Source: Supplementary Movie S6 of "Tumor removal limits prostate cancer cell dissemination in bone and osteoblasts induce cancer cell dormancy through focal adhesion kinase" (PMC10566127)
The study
The authors grow human prostate cancer cells with different cell types of the bone environment, or treat them with drugs, and study proliferation, dormancy and focal adhesion kinase (FAK).

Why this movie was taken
It belongs to a set comparing FAK in C4-2B cells grown alone or with other cells. C4-2B cells overexpress GFP-tagged mouse FAK (green, showing where the tagged protein is). If this is S6, they are co-cultured with mouse OP-9 mesenchymal cells, for which no fluorescent label is described. Single green fluorescence panel; the printed clock runs from 0 to 3 days in 38 frames, so about 2 h per frame. No scale bar in the frames.

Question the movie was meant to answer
Where in the cells is GFP-FAK during culture, and does its distribution change with time?

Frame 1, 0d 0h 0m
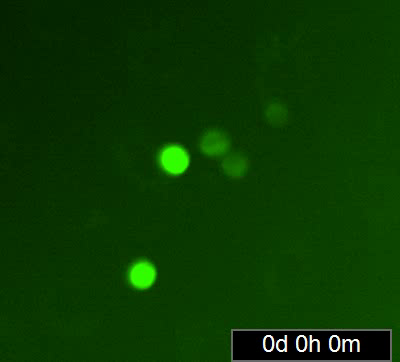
C4-2B prostate cancer cells, a line that can grow in bone, carry extra FAK fused to GFP, so the signal shows where the tagged kinase sits, though not whether it is active. FAK is known from other work to be largely cytosolic (PMC8836199) and autoinhibited until integrins bind matrix and cluster. It is then recruited through talin and paxillin to focal adhesions, where it autophosphorylates at Y397, binds Src and promotes spreading, migration, survival and proliferation. FAK can also enter the nucleus, and low FAK signalling has been linked to dormancy in other tumour cells. The experiment asks whether the pool moves between these places over three days, probably beside OP-9 stromal cells. These carry no label, but very faint rings behind the cancer cells, absent from the two movies listed as lacking partner cells, are probably their autofluorescent cytoplasm around dark nuclei; their edges cannot be followed.

At the start the cancer cells are round and show no lamellipodia or other protrusions, as expected of cells that were recently seeded and have not yet spread. GFP-FAK fills each cell, with no peripheral adhesion plaques resolved. Two cells are very bright and three much dimmer, which probably reflects uneven expression, although the dim, blurred cells may also lie out of focus. The bright cells look saturated, so a nuclear or cortical enrichment inside them could be hidden.

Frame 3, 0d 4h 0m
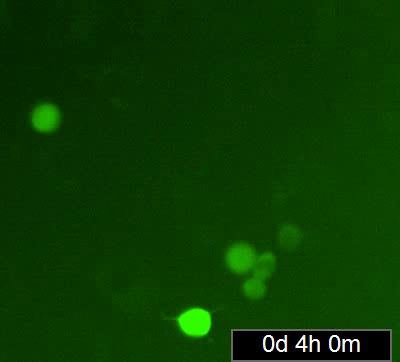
One cancer cell now seems to be gripping its surroundings. The bright cell that was still round at 2 h has become angular and carries thin processes on several sides, the longest drawn out from a pointed corner. These are probably filopodia, actin-driven probes whose integrins test the matrix or an unseen stromal cell before spreading. GFP-FAK lights the processes faintly, but no plaques are resolved and the body is saturated, so recruitment to adhesions remains unproven.

The other cells remain mostly round and are probably weakly attached. One bright cell was gone by 2 h, most likely adrift, and the remaining one had moved relative to its dim neighbours. Between 2 and 4 h most cells shifted together, which suggests a moved field rather than migration; this may also have brought the isolated cell into view. The dim pair is now a cluster of three. The added, irregular member has uneven signal; it could have drifted in or come from division or fragmentation, and the 2 h gap cannot tell.

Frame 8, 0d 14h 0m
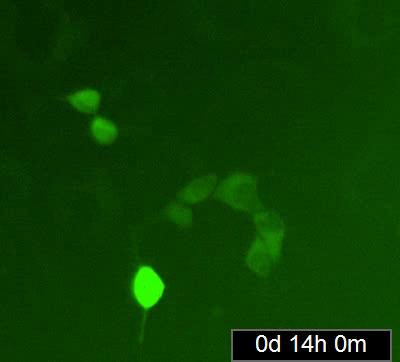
The cancer cells pass from tentative contact to division and then real spreading, at different speeds. The largest round cell of the dim cluster is gone by 6 h and two smaller cells take its place, making four rounded cells with about the same total signal, so it has probably divided. The cluster flattens from 8 h and is stretched into spindles and wedges by 12 h. By 14 h its cells are shorter and form an open arc, still touching, so they have probably pulled apart by traction while keeping some adhesions to each other. A small extra cell at one end could be a daughter or an arrival.

The very bright cell's grip at 4 h was temporary: it rounds up by 8 h, stays single, then respreads into a spindle with a long process. The isolated round cell has probably divided too, since an abutting pair of smaller cells lies near its place by 8 h; these cells separate and begin to taper. Cells thus keep cycling soon after seeding.

In the spread cells GFP-FAK is mainly cytoplasmic, around a darker oval that is probably the nucleus. No adhesion plaques are resolved, and the dimming may simply reflect thinner cells. The large joint shifts are field movement.

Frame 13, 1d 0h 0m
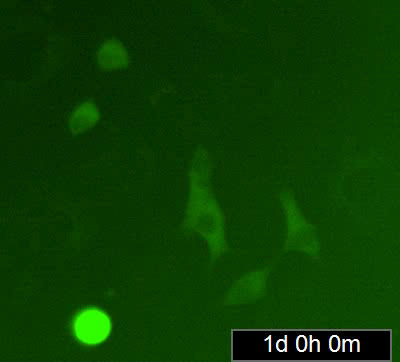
The cancer cells loosen their contacts with one another while spreading further. The arc splits into two groups by 16 h. One becomes a two-cell chain that is drawn out and then separates between 22 and 24 h, leaving at most a faint strand between its tapered cells. The other lengthens into a spindle; its internal borders are lost, probably because thin cells overlap, so its cell number is uncertain. Traction on the matrix is probably outcompeting cell–cell adhesion. The probable daughters, still touching at 18 h, are apart by 20 h but stay compact.

The very bright cell repeats its cycle: it rounds at 16 h, is angular again at 18 h, then is fully round at 22 and 24 h. This could be weak adhesion, stress or mitotic rounding; no division is seen.

GFP-FAK remains diffuse and cytoplasmic, clearest around the dark, probably nuclear oval in the spindle. Shape thus changes without a visible shift of FAK into plaques or the nucleus, though small adhesions could escape this resolution.

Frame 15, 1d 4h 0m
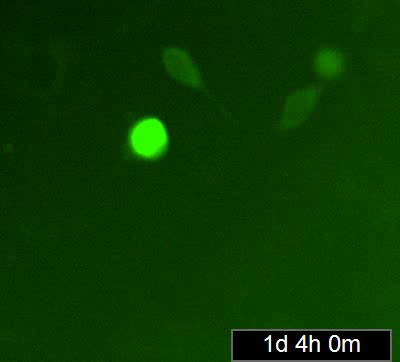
The cancer cells are pulling, letting go and rounding within hours, so their adhesion is still dynamic. By 1d 2h the long spindle resolves into two cells drawn apart and joined by a thin neck, confirming that it held more than one. By 4 h one teardrop cell remains in view, probably the lower of the pair, with a long process. Once the field shift is removed, its body has moved sideways by about a cell width while the process swings and its tip draws in by nearly as much, so neither end held firmly. Release of the neck under tension would explain the recoil. The neck is no longer visible, and the other cell has probably left the shifted field, as have the probable daughters.

The two parted chain cells meet again: one thins to a spindle by 2 h, then is a blurred ball at its neighbour's tip by 4 h. This could be mitotic rounding or detachment. The very bright cell stays round, with a faint fringe at 4 h that may be renewed protrusion.

GFP-FAK remains diffuse; the rounded cell's brighter signal probably reflects thickness, not recruitment.

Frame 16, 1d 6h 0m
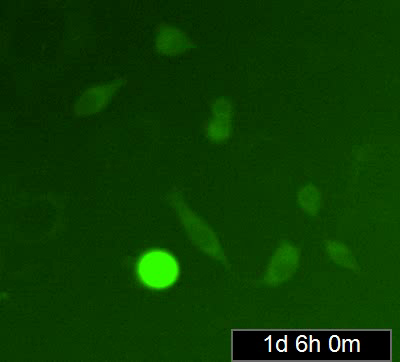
One cancer cell has probably completed division. The ball at its neighbour's tip is gone, and two compact cells, each smaller than that neighbour, lie apart on either side of its former position once the field shift is allowed for; together they carry about nine tenths of its signal. This favours mitotic rounding over detachment and suggests cycling rather than dormancy, although the split was missed and one cell could have arrived. The neighbour no longer touches either.

The teardrop cell has become a spindle. Relative to a fixed speck, its process tip and opposite end remain almost in place while its body has moved toward the tip. The tip, which still moved before 4 h, now seems anchored: actomyosin is probably pulling the body along the process while the rear still holds. Yet GFP-FAK forms no visible plaque at either end.

The very bright cell is smoothly round again, so its faint fringe did not lead to spreading. The shifted field also shows two tapered cells and a two-lobed pair. They lie near where the field shift would bring the lost daughters and the spindle's partner, so these are their probable identities.

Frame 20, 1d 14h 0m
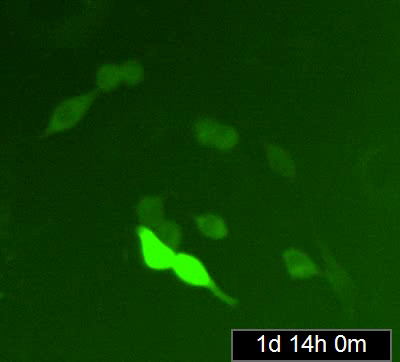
At least two cancer cells have probably divided, which argues against uniform dormancy. By 8 h the very bright round cell is two main lobes with a smaller bleb between them; these abut at 10 h, and by 14 h have stretched into two tapered bodies joined at a narrow waist. Respreading favours cytokinesis over apoptotic blebbing, so the rounding since 22 h now looks at least partly mitotic, though such a long round phase suggests delayed mitosis or weak adhesion beforehand.

Another cell reaches the tip of a tapered neighbour, is round at 10 h and is an abutting pair by 12 h. A rounded cell near the bright pair also becomes two, though overlap makes its origin uncertain. Division and reattachment coexist: one bright daughter extends a long process, and a dim cell flattens into a faint spindle after being linked to its neighbour by a thin strand at 12 h.

GFP-FAK stays cytoplasmic around dark, probably nuclear ovals, without resolved plaques; the bright pair remains saturated.

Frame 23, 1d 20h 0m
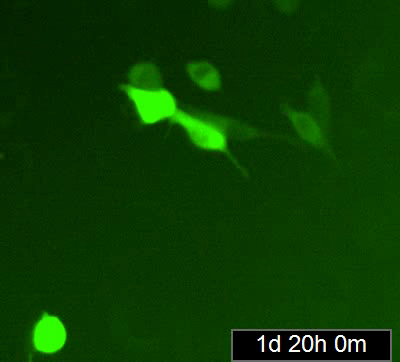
The cancer cells keep dividing and probing, and still show no uniform move into dormancy. Beside the upper pair, three cells become four by 16 h, with two small, bright, compact cells at the middle, so one has probably divided in under 2 h; by 18 h they have regrouped into two separate pairs. They are then out of view, as the field has shifted.

The very bright daughters finish separating by 18 h, probably completing abscission. The one with the process moves away from its sister and its tip advances, but by 20 h body and tip have both drawn back and it touches her again, which suggests weak front adhesions. A dim neighbour first lies between them, then elongates and extends a thin process toward the dim couple.

At 20 h the retreating daughter is less saturated and shows a darker interior, probably its nucleus, so its GFP-FAK also looks mainly cytoplasmic. Thinning or focus could explain the dimming. No plaques are resolved at its tip. The bright round cell newly in view cannot be traced.

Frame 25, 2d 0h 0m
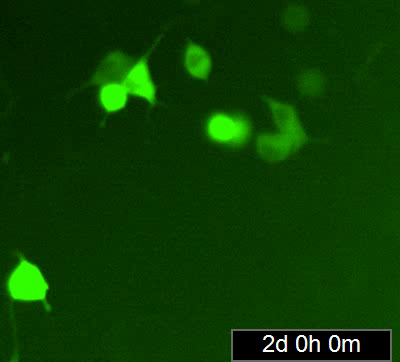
The brightest lineage is probably dividing again. The saturated daughter, a single tapered cell at 1d 18h, is two-lobed by 22 h, and at 2d 0h a round cell and a triangular cell with a long process lie there, together covering about the same saturated area. Its neighbours were all dim, so no bright cell lay close enough to be uncovered or to swap places; a second division, 14–16 h after the first, is likelier. Its sister, the retreating daughter, first draws away on a thin strand, then gives up its process and becomes a blurred, lobed ball in the same place, which fits mitotic rounding, although detachment is possible.

The untraced bright round cell instead becomes angular by 22 h and polygonal with short processes by 2d 0h. It respreads with no visible division and moves about one cell width while a background speck barely shifts, so this is probably migration.

The dim neighbour reaches the couple by 22 h, then shortens against one member while the other becomes a separate, blurred ball.

GFP-FAK remains cytoplasmic around a dark, probably nuclear oval in the small cell beside this group; even spreading cells show no resolved plaques.

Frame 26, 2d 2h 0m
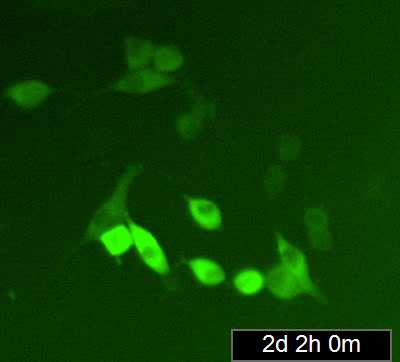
The second bright sister has probably divided too. Its lobed ball, once the field shift is allowed for, has given way to two compact cells, one on either side of its former place and each little more than half its area. One is already tapered with a short process, the other still round. No other bright cell had been nearby, so division is far likelier than detachment or two overlapping cells moving apart. The two sisters would then have divided within about 4 h of each other and 14–18 h after their mother; in other lineages sisters also have similar cycle lengths (PMC7018508).

The triangular cell has drawn in its long process and become a spindle, its body moving away from where that process pointed. Its front adhesions have probably failed while actomyosin pulled it the other way. Its dim neighbour instead thins and extends a broad protrusion, while the saturated round cell turns angular without moving, so it is probably regripping. The dim couple holds together.

GFP-FAK clearly surrounds a dark, probably nuclear oval in the spindle and in the isolated cell, without resolved plaques. Shape still changes faster than FAK's visible distribution. The cluster above, newly in view, may include the lost upper pairs.

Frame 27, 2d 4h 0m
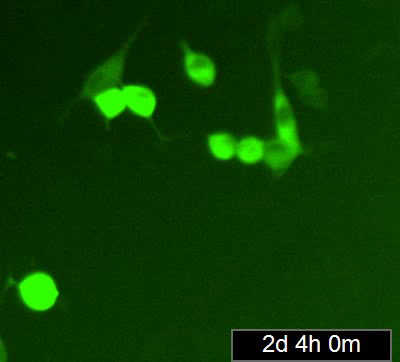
The cancer cells keep regripping rather than settling. Measured against the background speck, the bright spindle has shortened to a compact body beside its saturated partner, trailing a thin, bent strand toward where its far end lay. This is probably a retraction fibre: actomyosin contracts the cell while remnant adhesions hold the old tip. Its dim neighbour's broad protrusion has narrowed to a long process whose tip has hardly retreated, so it too may still be anchored.

The two compact cells, probably new daughters, now almost touch, and the tapered one has lost its visible process and rounded, so its early respreading did not last. In the dim couple, one member extends a long process toward faint cells while the other becomes angular.

GFP-FAK still surrounds a dark, probably nuclear oval in the isolated cell and the elongating cell, with no plaques resolved at process tips. The field again includes the polygonal bright cell last seen at 2d 0h, close to its old place but now round and saturated; it has probably let go, either to divide or through weak attachment.

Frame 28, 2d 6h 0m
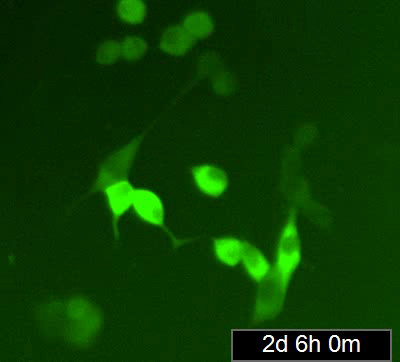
The cancer cells are again reusing old footholds. After the shared field shift is removed, the bent strand of the bright shortened cell is still pinned at its bend, but it is now thicker, flared there and brighter, and its cell tapers toward it. Cytoplasm has probably flowed back in, so calling it a remnant retraction fibre was too passive. Its partner's body withdraws from a process tip that stays put, a sign of anchorage under tension.

In the couple, one member draws back its long process from the faint cells while the other lengthens into a wedge on the opposite side. The two compact cells touch, and both become angular or tapered as they probably respread.

GFP-FAK brightens at the strand's flare, but extra cytoplasm explains this as well as adhesion recruitment; elsewhere it still surrounds dark, probably nuclear ovals. The large round cell has left view, its fate unknown. Blurred round cells where none lay before may be floating, while the round pairs now in view above cannot be traced.

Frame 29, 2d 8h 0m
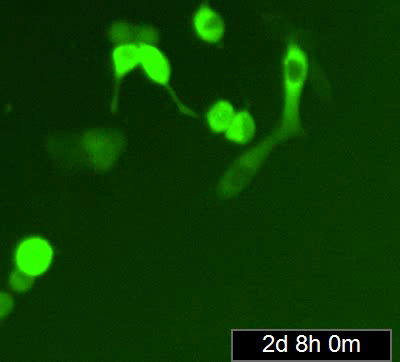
The cancer cells are still making and breaking footholds, and one may have just divided. The dim neighbour above the bright couple has lost its wedge shape, and two small, equally dim round cells abut there. Mitotic rounding and cytokinesis would fit; retraction beside an arriving cell is also possible, as the 2 h gap hides the steps.

Relative to the background speck, the bent strand's flare has moved outward and its far thread has turned, so its anchorage was temporary. Its partner's process tip has advanced, so this is active protrusion, not just a trailing tether. The two compact cells have instead rounded while touching; their expected respreading did not last. In the dim couple, the lower cell stretches away from its partner, leaving a narrow junction, probably under traction.

GFP-FAK sharply outlines a dark, probably nuclear oval in the upper partner, the clearest sign yet of cytoplasmic FAK; its flared foot shows no plaques. The large saturated round cell now in view may be the earlier one, still undivided.

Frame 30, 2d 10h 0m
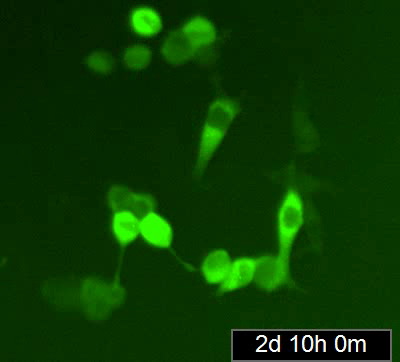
The cancer cells keep moving and regripping, and the probable late division gains support. After the shared field shift is removed, the two small dim cells hold their place above the bright couple, have lost their roundness and each show a dark, probably nuclear interior, as expected of daughters re-forming nuclei and respreading.

The isolated cell, an oval at 8 h, is probably now the long spindle above. Its tapered end lies near its old position while its nucleus and broad end lie well ahead, suggesting a protruding front and an adhesion-held rear.

The lower cell of the dim couple does the opposite: its stretched body recoils to a rounded cell against its partner's foot, so its far adhesions probably let go while their junction held. One compact cell regrows a pointed process, and the left bright cell's process extends to the blurred dim cells.

GFP-FAK remains cytoplasmic around nuclei; in the spindle it is bright behind the nucleus and fades toward the tail, without resolved plaques.

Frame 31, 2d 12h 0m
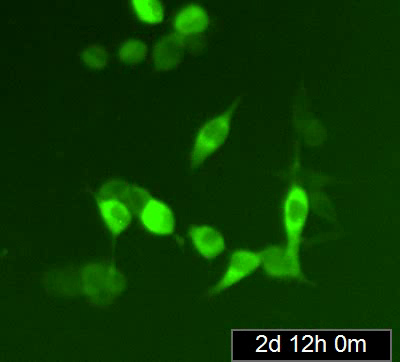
The cancer cells keep reversing direction and letting go of one another, so no stable polarity has formed. After the shared field shift is removed, the spindle's tail end hardly moves, but its nucleus slides back toward it and the former broad front narrows to a thin process whose tip nearly holds. Front and rear have probably swapped, making my "protruding front, adhesion-held rear" only temporary; actomyosin may be pulling the body between two footholds.

The two compact cells part. One moves toward the bright pair, while the other lengthens its process as the tip advances. The saturated cell's flared foot shrinks to a faint remnant near its body, so that adhesion has probably failed. Its left partner draws away with a thinner process still reaching the blurred cells, and the dim daughters become a flattened arc bridging them.

GFP-FAK now clearly surrounds the left partner's dark, probably nuclear oval, perhaps because the cell thinned. One tiny bright dot beside this nucleus, already faint at 2d 10h, lies away from the process tip, so it is more likely a vesicle or an aggregate of overexpressed protein than an adhesion. The spindle's bright cytoplasm stays on the same side of its nucleus despite the reversal, with no resolved plaques.

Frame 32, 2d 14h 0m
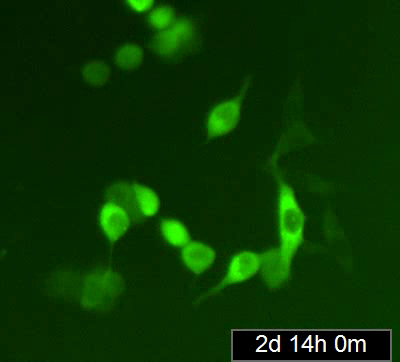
The saturated cancer cell has probably just divided. With the background speck stationary, two smaller cells now lie on either side of the place it occupied, already a gap apart, and neither matches a neighbour seen before. It is one of the two bright cells that appeared when the saturated daughter split by 2d 0h, and the couple has stayed together in view since, so it has probably cycled again in about 14–16 h. Its flared foot is gone, as expected if adhesions were dismantled for mitosis.

The isolated spindle advances along its thin process: the tip extends while the old tail releases and shortens. My front–rear swap was therefore probably just a pause under tension. The upper couple member loses its lower foot, and its upper process swings toward a faint, flattening cell. The tapered compact cell pushes its process further out.

GFP-FAK still outlines dark, probably nuclear ovals, with no plaques resolved at the advancing tips. The daughters' lower saturation does not imply FAK loss.

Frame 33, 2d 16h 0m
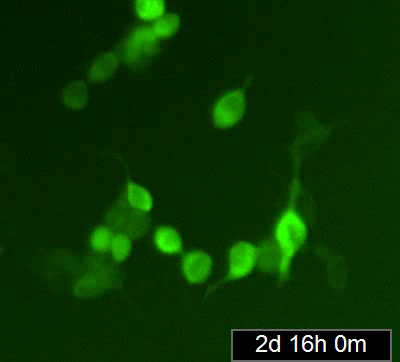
A second bright cancer cell has probably divided. Two small abutting cells have replaced the left partner, whose nucleus was still outlined 2 h ago, so it would have gone from interphase to two cells between frames. Its tether to the blurred cells is gone, as expected if adhesions were dismantled. Its saturated partner probably divided just before. The two probably arose together from one bright cell about 2d 0h, so they look like sisters that divided again within about 4 h of each other after some 16 h. One of the partner's daughters already extends a long, thin process while the other stays compact, so they are reattaching unequally.

The isolated spindle's tail has released and its body has moved toward a nearly stationary tip, supporting traction along an anchored process. The tapered compact cell retracts its process instead. The upper couple member again shows a lower foot, so my "loss" was perhaps overlap.

The round cells above shift together without protrusions while the speck barely moves, suggesting weak attachment or transport by unseen cells.

The new pair's GFP-FAK is diffuse, without a clear nuclear outline; no process tip shows plaques.

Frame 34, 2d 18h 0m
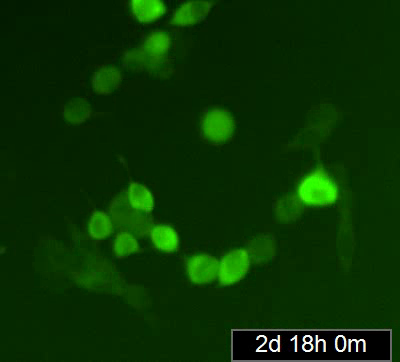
The upper couple member has pulled itself along its upper process. With the background speck still, its body has moved more than one cell width toward the faint flattening cell, its lower foot is gone and the process is now a short neck. Actomyosin has probably drawn the body toward a holding front once the rear adhesions let go. Two dim round cells lie in its wake where one was visible; neither is smaller than the original, so uncovering is likelier than division.

The isolated cell has lost its process, become a smooth ball and no longer shows a nuclear outline, so it may be entering mitosis or detaching. The tapered compact cell also withdraws its process and rejoins its old partner.

The newest pair has separated, with a dark, probably nuclear oval clear in one cell, strengthening the case for division. Above, one formerly round cell has tapered and moved, so weak attachment there was not universal.

GFP-FAK remains cytoplasmic, without resolved plaques; the advancing cell's brighter signal fits a shorter, thicker body.

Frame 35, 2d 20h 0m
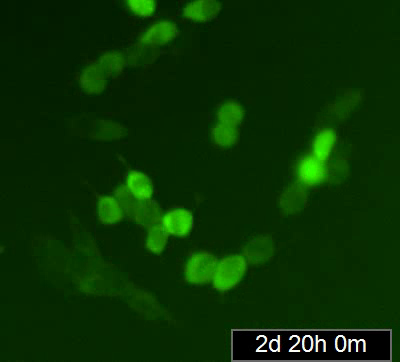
Two more cancer cells have probably divided, so cycling continues into the last hours. With the speck still, the isolated ball is now two equal, abutting, smaller round cells in its place. This settles the earlier choice in favour of mitosis over detachment: the cell gave up its process, rounded, then cleaved.

The bright cell that had pulled itself upward is now an oval and a blurred round cell, abutting. Since no similarly bright cell lay nearby, division is likelier than arrival, despite the nucleus outlined 2 h ago. The blurred member probably sits higher and is not yet spread.

The faint elongated cell beside them has apparently recoiled into a compact body, and the faint cell above has shortened and drawn away. In the cluster, one small cell has moved against a bright neighbour, which extends a faint thread with a wider tip.

Neither new pair shows a nuclear outline, as expected if envelope breakdown mixed GFP-FAK through each cell, though rounding and saturation also hide nuclei. No plaques are resolved.

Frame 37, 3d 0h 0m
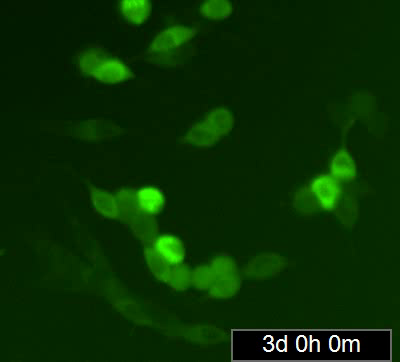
Proliferation continues to the end, so these cancer cells have not become uniformly dormant. With the speck still, the two large touching cells lose their nuclear outlines and round by 22 h, and by 3d 0h four smaller cells occupy their place. They are the compact pair that probably arose together about 2d 2h, so they look like sisters that both divided within the same 2 h, some 22 h later. Sisters often have similar cycle lengths in other lineages (PMC7018508).

The isolated daughters re-form dark, probably nuclear ovals by 22 h, then one tapers, which supports their division. The bright right-hand pair follows: both nuclei reappear, the blurred member sharpens and becomes angular, and its partner keeps a thin process toward the faint cells as its body draws back, probably against an anchored tip. In the cluster, two bright cells round up; a dark band across one could be metaphase chromosomes excluding GFP-FAK, but as both probably arose only about 10 h ago an off-centre nucleus is likelier. The faint cells below stretch into a long arc.

Over three days GFP-FAK remains mainly cytoplasmic, without resolved plaques. It mixes through cells at division and is excluded again afterwards; its phosphorylation cannot be read here.

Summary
FAK normally joins integrin adhesions, linking grip on the matrix to traction, survival and growth; here GFP reports its location, not its activity. The C4-2B cells begin round and probably barely attached. One puts out thin processes by 4 h, and most spread between 8 and 14 h, then pull apart. From then on they repeatedly extend, anchor, contract and let go: at 1d 6h and 2d 16h cell bodies advance toward nearly stationary process tips, while at 2d 12h a spindle temporarily slides back.

Cycling runs alongside this from the start: two round cells have probably divided by 8 h. The brightest cell rounds from 22 h and is two-lobed by 1d 8h. Its two daughters probably divide again by 2d 0h and 2d 2h, and their four offspring by 2d 14h, 2d 16h and, for the last two, 3d 0h, so one cell would have given eight in about 40 h. Other probable divisions include the isolated cell, the clearest, which withdraws its process, rounds by 2d 18h and is a pair by 2d 20h. In published control cultures the related C4-2B4 cells divide two to three times in 72 h (PMC6901558). These cells are therefore not uniformly dormant, although individual quiescent cells cannot be excluded. Field shifts, overlap and 2 h gaps leave several other lineages uncertain.

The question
Largely answered at this resolution. In spread cells GFP-FAK is mainly cytoplasmic and surrounds a darker, probably nuclear oval, clearest at 2d 8h and 2d 12h and still visible at 3d 0h. I see no lasting shift into the nucleus or resolved adhesion plaques. The clearest change follows division: the isolated pair shows no nuclear outline at 2d 20h but regains it by 2d 22h, probably as nuclei re-form.

Faint background rings, absent from the two movies listed as lacking partner cells, support this being a co-culture, probably with OP-9. In those partner-free movies GFP-FAK also lies in the cytoplasm around dark nuclei and the cells also multiply, so no redistribution specific to co-culture is evident. Early round cells (0d 0h) and saturated cells (1d 6h) hide internal distribution, so early and late patterns cannot be compared fairly. Overexpression and limited resolution may mask small adhesions. FAK phosphorylation, and any finer OP-9 effect, cannot be judged here.

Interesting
First, probable sister cells divide close together in three cases within one lineage: by 2d 0h and 2d 2h, by 2d 14h and 2d 16h, and within the same interval before 3d 0h. This could mean inherited cycle timing, as in other lineages (PMC7018508). Confidence is moderate, since all cases come from one founder. Track nuclei with a FUCCI reporter every 10 minutes and compare sisters with unrelated neighbours.

Second, cell bodies and nuclei slide between held process ends (1d 6h, 2d 12h, 2d 16h) without visible FAK plaques. Small or short-lived adhesions may suffice. I am fairly sure of the movement, unsure of the mechanism. Image paxillin and GFP-FAK by TIRF, measure traction, and inhibit myosin II or FAK.

Third, the brightest cell stays mostly round for about 10 h before dividing (22 h to 1d 8h), and its apparent width has grown by about a third since the start. Its daughters then divide after only 14–18 h. High GFP-FAK might weaken adhesion or delay mitosis, or an oversized, perhaps polyploid, cell may be dividing quickly back to normal size. With one cell and a saturated signal, confidence is low. Relate expression and DNA content to rounding time across many cells, using GFP-only controls and a chromatin marker.

